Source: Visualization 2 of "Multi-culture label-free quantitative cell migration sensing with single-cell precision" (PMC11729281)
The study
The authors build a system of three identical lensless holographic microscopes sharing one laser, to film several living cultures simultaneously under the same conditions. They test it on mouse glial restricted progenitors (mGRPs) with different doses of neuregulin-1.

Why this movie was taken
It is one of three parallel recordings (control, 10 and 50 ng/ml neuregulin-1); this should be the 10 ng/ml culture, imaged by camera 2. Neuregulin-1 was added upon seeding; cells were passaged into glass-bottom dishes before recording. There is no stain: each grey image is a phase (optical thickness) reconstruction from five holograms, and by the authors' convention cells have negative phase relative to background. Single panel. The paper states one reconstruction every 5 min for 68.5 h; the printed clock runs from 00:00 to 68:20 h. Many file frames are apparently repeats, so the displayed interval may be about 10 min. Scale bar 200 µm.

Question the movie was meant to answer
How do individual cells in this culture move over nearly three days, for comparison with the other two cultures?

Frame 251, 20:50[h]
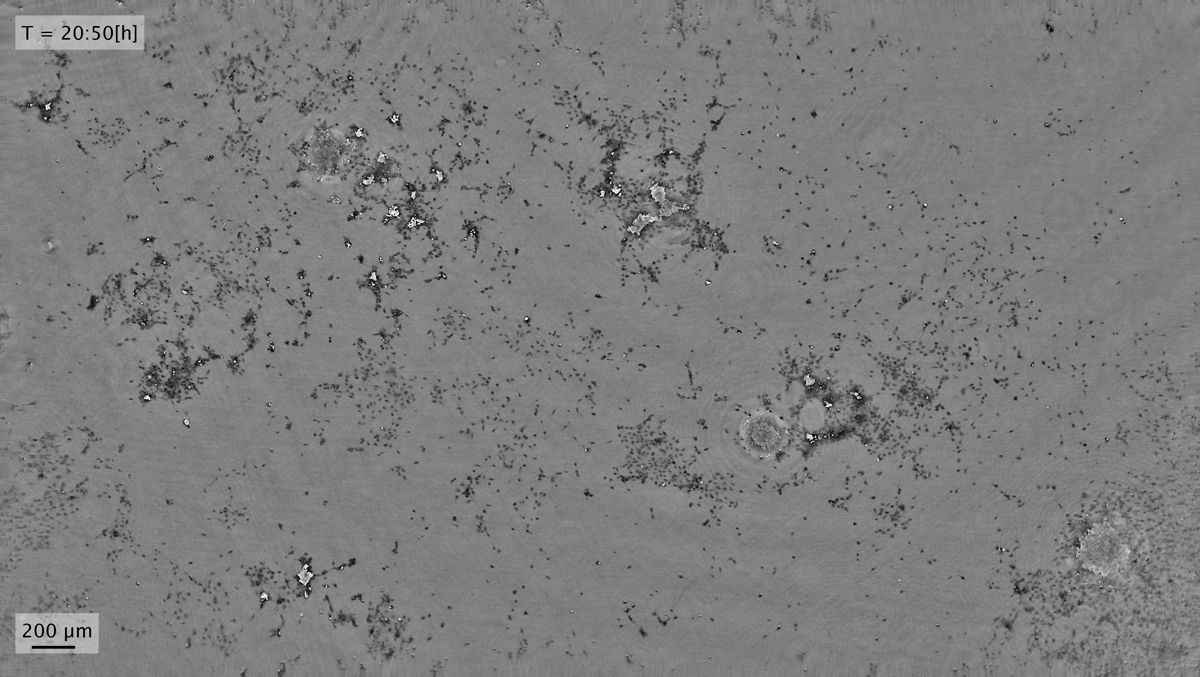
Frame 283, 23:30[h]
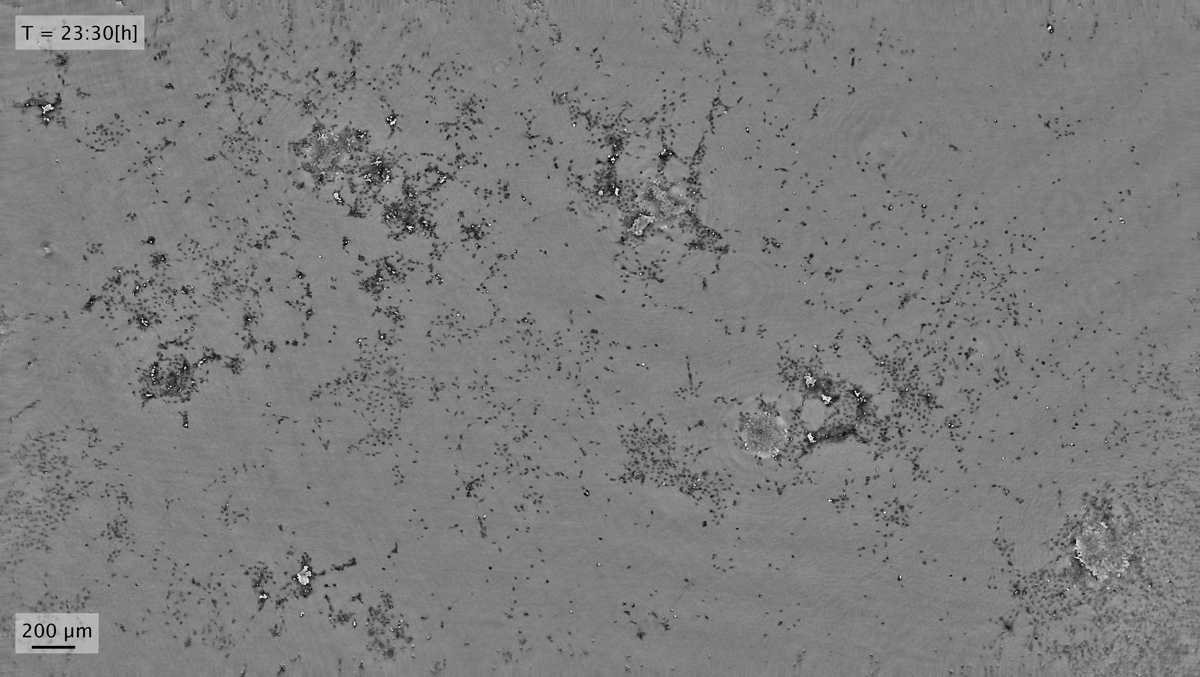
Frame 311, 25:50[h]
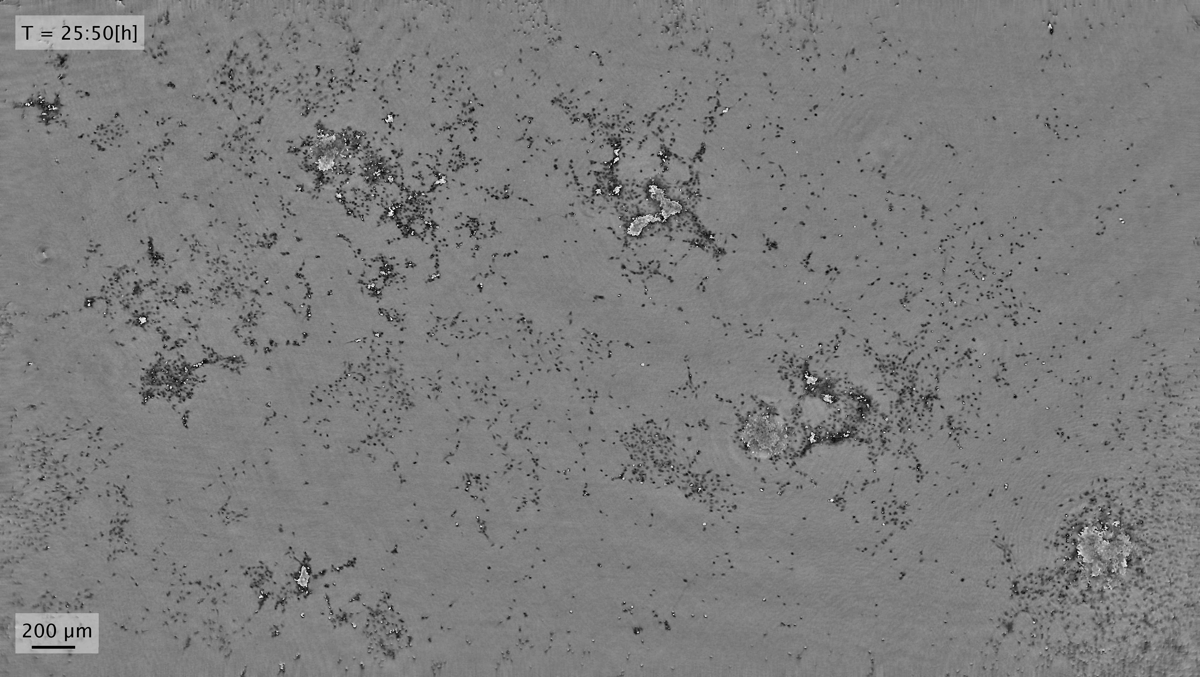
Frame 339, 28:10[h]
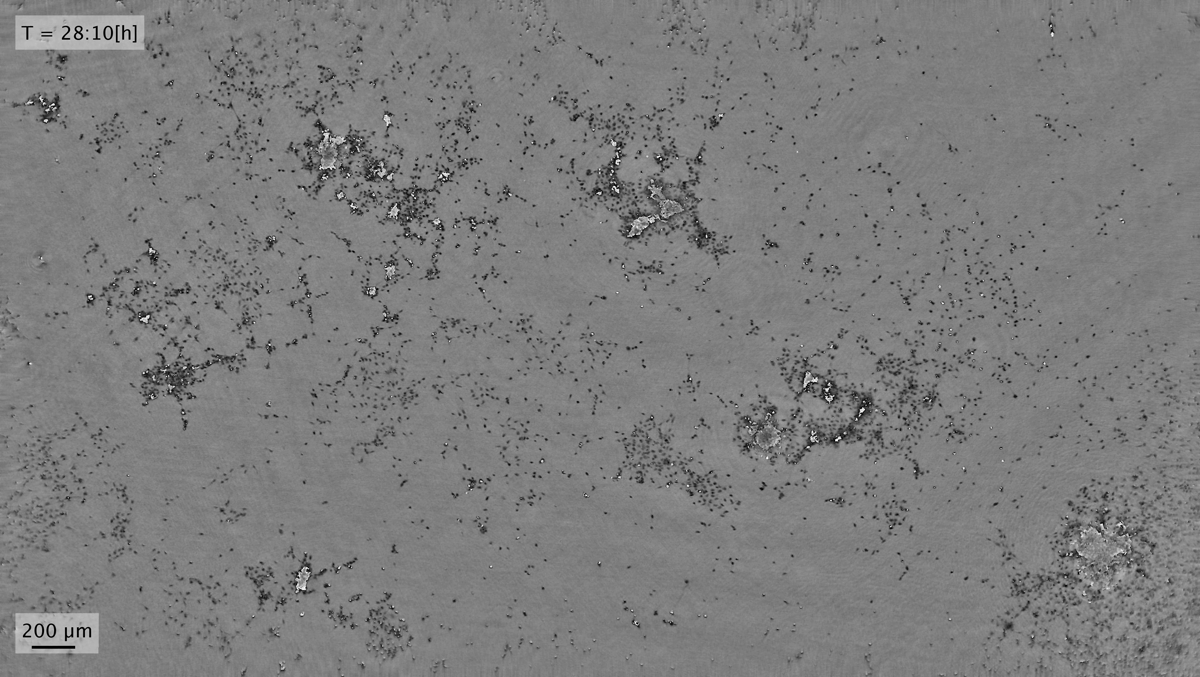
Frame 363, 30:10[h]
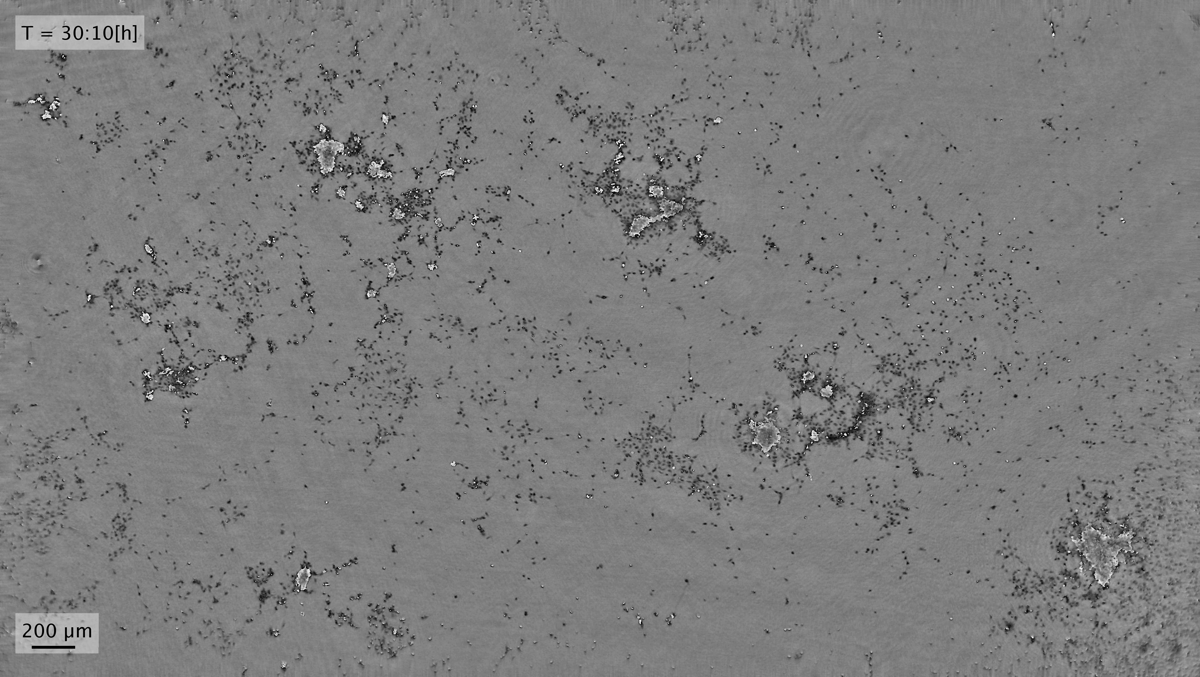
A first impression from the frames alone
Spatially separate clusters thin at about the same time (about 20-25 h), then re-thicken by about 32 h. Seen: before about 20 h the clusters changed on their own schedules. From frame 251 to 283 the beads, lobed body and left cluster lose thick, phase-wrapped cores. The upper-central upper lump fades briefly, and the right-central and lower-right bodies turn patchy and granular. By frames 352-375 bounded cores are back in most of them. My summary recorded no such dip in the two parallel dishes, which share the laser. Inference: clusters without visible contact may have responded to something dish-wide, such as a secreted factor, medium or pH change, ligand depletion, or a shared time since plating that lowered actomyosin tension. A camera-specific focus or reconstruction shift could lower wrapped area in only one dish, so the cause is open.

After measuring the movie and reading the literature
Scattered cell clumps flatten, then re-gather
In this one dish, 9 of 19 measured regions lost and then regained thick cell clumps around 20-32 hours and 17 of 19 regained or gained them after about 24 hours; the one untreated dish showed a similar gain about 10 hours earlier, and the cause is untested.

What could not be tested comes first. There is one dish per condition, the phase is wrapped so cluster volume is unknown, raw holograms are not available, and nothing reports adhesion, tension or medium. The cause is therefore untested.

What is seen is a change of shape. At frames 177-251 the upper-left beads are bright lumps; by 283-305 they are carpets of resolvable cells; by 329-375 compact cores have formed. Whole-field bright area goes from about 1040 px at 15 h to 661 at 24 h and 1493 at 32 h, while dark cell area does not fall. Two of three bodies measured widen and then shrink; the third, lower-right, widens and stays wide.

The stated synchrony is only partly right. Of 19 blocks, 9 fall and then rise, 17 rise, and 11 have their minimum at 20-26 h. The common V just exceeds a circular-shift null (p=0.023) in a movie picked for it, and distant blocks correlate weakly, r=0.22. The left cluster had thinned by about 6 h, the right-central main cluster by 8-12 h, and bright area of the right-central round body rose in the trough. Bright area rises with midpoint 28.6-28.8 h, but small-spot midpoints in single blocks range 17.8-36 h, quartiles 25.4-29.0.

In the control, 11 of 25 blocks share an earlier trough at 10-14 h, with a small whole-field fall, and the rise has midpoint 18.6-19.2 h. Cores condense from flat carpets there too. The 50 ng/ml dish has no common trough, though its small spots climb slowly in 13 of 26 blocks. An event shared by all dishes fits poorly; one private to a dish remains open.

Focus is not fully excluded. Noise and isolated-cell contrast are steady at 18-28 h, but the single static object in this movie varied by about 17%, and control cell sharpness dips near its own trough.

I infer that variable spreading gives way to wider compaction, and that the dip is the trough between. A neuregulin delay is a lead only.

The paper segments clusters but plots only small-cell speed, where control and 10 ng/ml rise together at 20-27 h. The nearest paper opened describes flat-to-compact change in RAS-activated epithelia. What is left as new is the spread-then-compact sequence in glial progenitors and its 10 h offset between two dishes: a new case of a known kind, needing replicates.

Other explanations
1. Focus or reconstruction drift, about 15%. For: per-frame autofocus; the only static object found in this movie changes amplitude 1.04 (14 h), 1.22 (22 h), 1.06 (26 h), and 50 ng/ml references vary 0.96-1.20; isolated-cell sharpness in the control dips at about 10-13 h and control noise rises between 10 and 20 h, near its trough. Against: in the main movie noise (2.0-2.2), isolated-cell minimum (75-76) and gradient (24.5-25.7) are steady at 18-28 h; beads resolve into cells; 14 control references stay within 0.96-1.09 in amplitude and 0.92-1.04 in gradient.
2. Event shared by all dishes (temperature, CO2, handling) at 20-25 h, about 10%. Against: control turns about 10 h earlier, 50 ng/ml has no common trough. For: Fig. 3 small-cell speed of control and 10 ng/ml rises together at 20-27 h.
3. Event or cue private to this dish (medium, pH, secreted factor), about 25%: not excluded, not tested.
4. Independent cluster cycles coinciding, about 25%. For: only 9 of 19 blocks, p=0.023 in a chosen movie, far r=0.22. Against: 17 of 19 blocks rise.
5. Wrapping ambiguity (thicker, not thinner): unlikely for beads, open for lobed and ringed bodies.
6. Division or death making bright spots: cannot tell; in this movie 69-83% of tiny spots lie within 3 px of bright pixels in the previous kept frame.
7. Neuregulin delays compaction: about 10%; n=1 dish per dose, unequal starting density and aggregation.
(Not mutually exclusive.)

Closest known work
Nearest opened: PMC8514103 (passages): confined RAS-activated epithelial monolayers shrink, then turn abruptly from 2D into compact 3D aggregates, likened to active dewetting. Same: flat-to-compact change with shrinking footprint. Differs: oncogene-induced, confined, epithelial, no earlier spreading of aggregates.
PMC3422298 (passages): aggregate size depends on migration and adhesion lifetime. Same: motile cells aggregating on a substrate. Differs: no timed reversal in passages read.
PMC7593581 (passages): human neural progenitor colonies spread and form rosettes near-synchronously within 6 h of mechanical induction. Differs: imposed start, rosettes.
PMC11285874 (abstract only) and PMC4196904 (abstract only): aggregate spreading; Schwann-cell clusters in co-culture.
Left as new: in glial progenitors, spreading followed by compaction in 9 of 19 blocks of one dish, with the compaction about 10 h apart between two dishes. Eight searches only.

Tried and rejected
Rejected: drift or jumps (<=0.2 px); repeated kept frames or splice; dependence of rise time on threshold in main and control; uniform thinning of all clusters; 'no dip in either parallel dish' (control trough at 10-14 h).
Inconclusive: static focus references in the main movie (1 object, itself varying), so focus is only tested by isolated cells and noise; logistic windows (14-36 h main, 6-30 h control) were chosen after seeing the curves; logistic fits for 50 ng/ml bright area were meaningless (bootstrap about 6-32 h). Unreliable: lower-right outline, right-central bright count.
Not run: null for rise-only synchrony, tracking of tiny spots. Cannot be run: raw-hologram refocus, phase unwrapping from 8-bit compressed video, replicate dishes. First global-metrics run returned nothing and was redone.

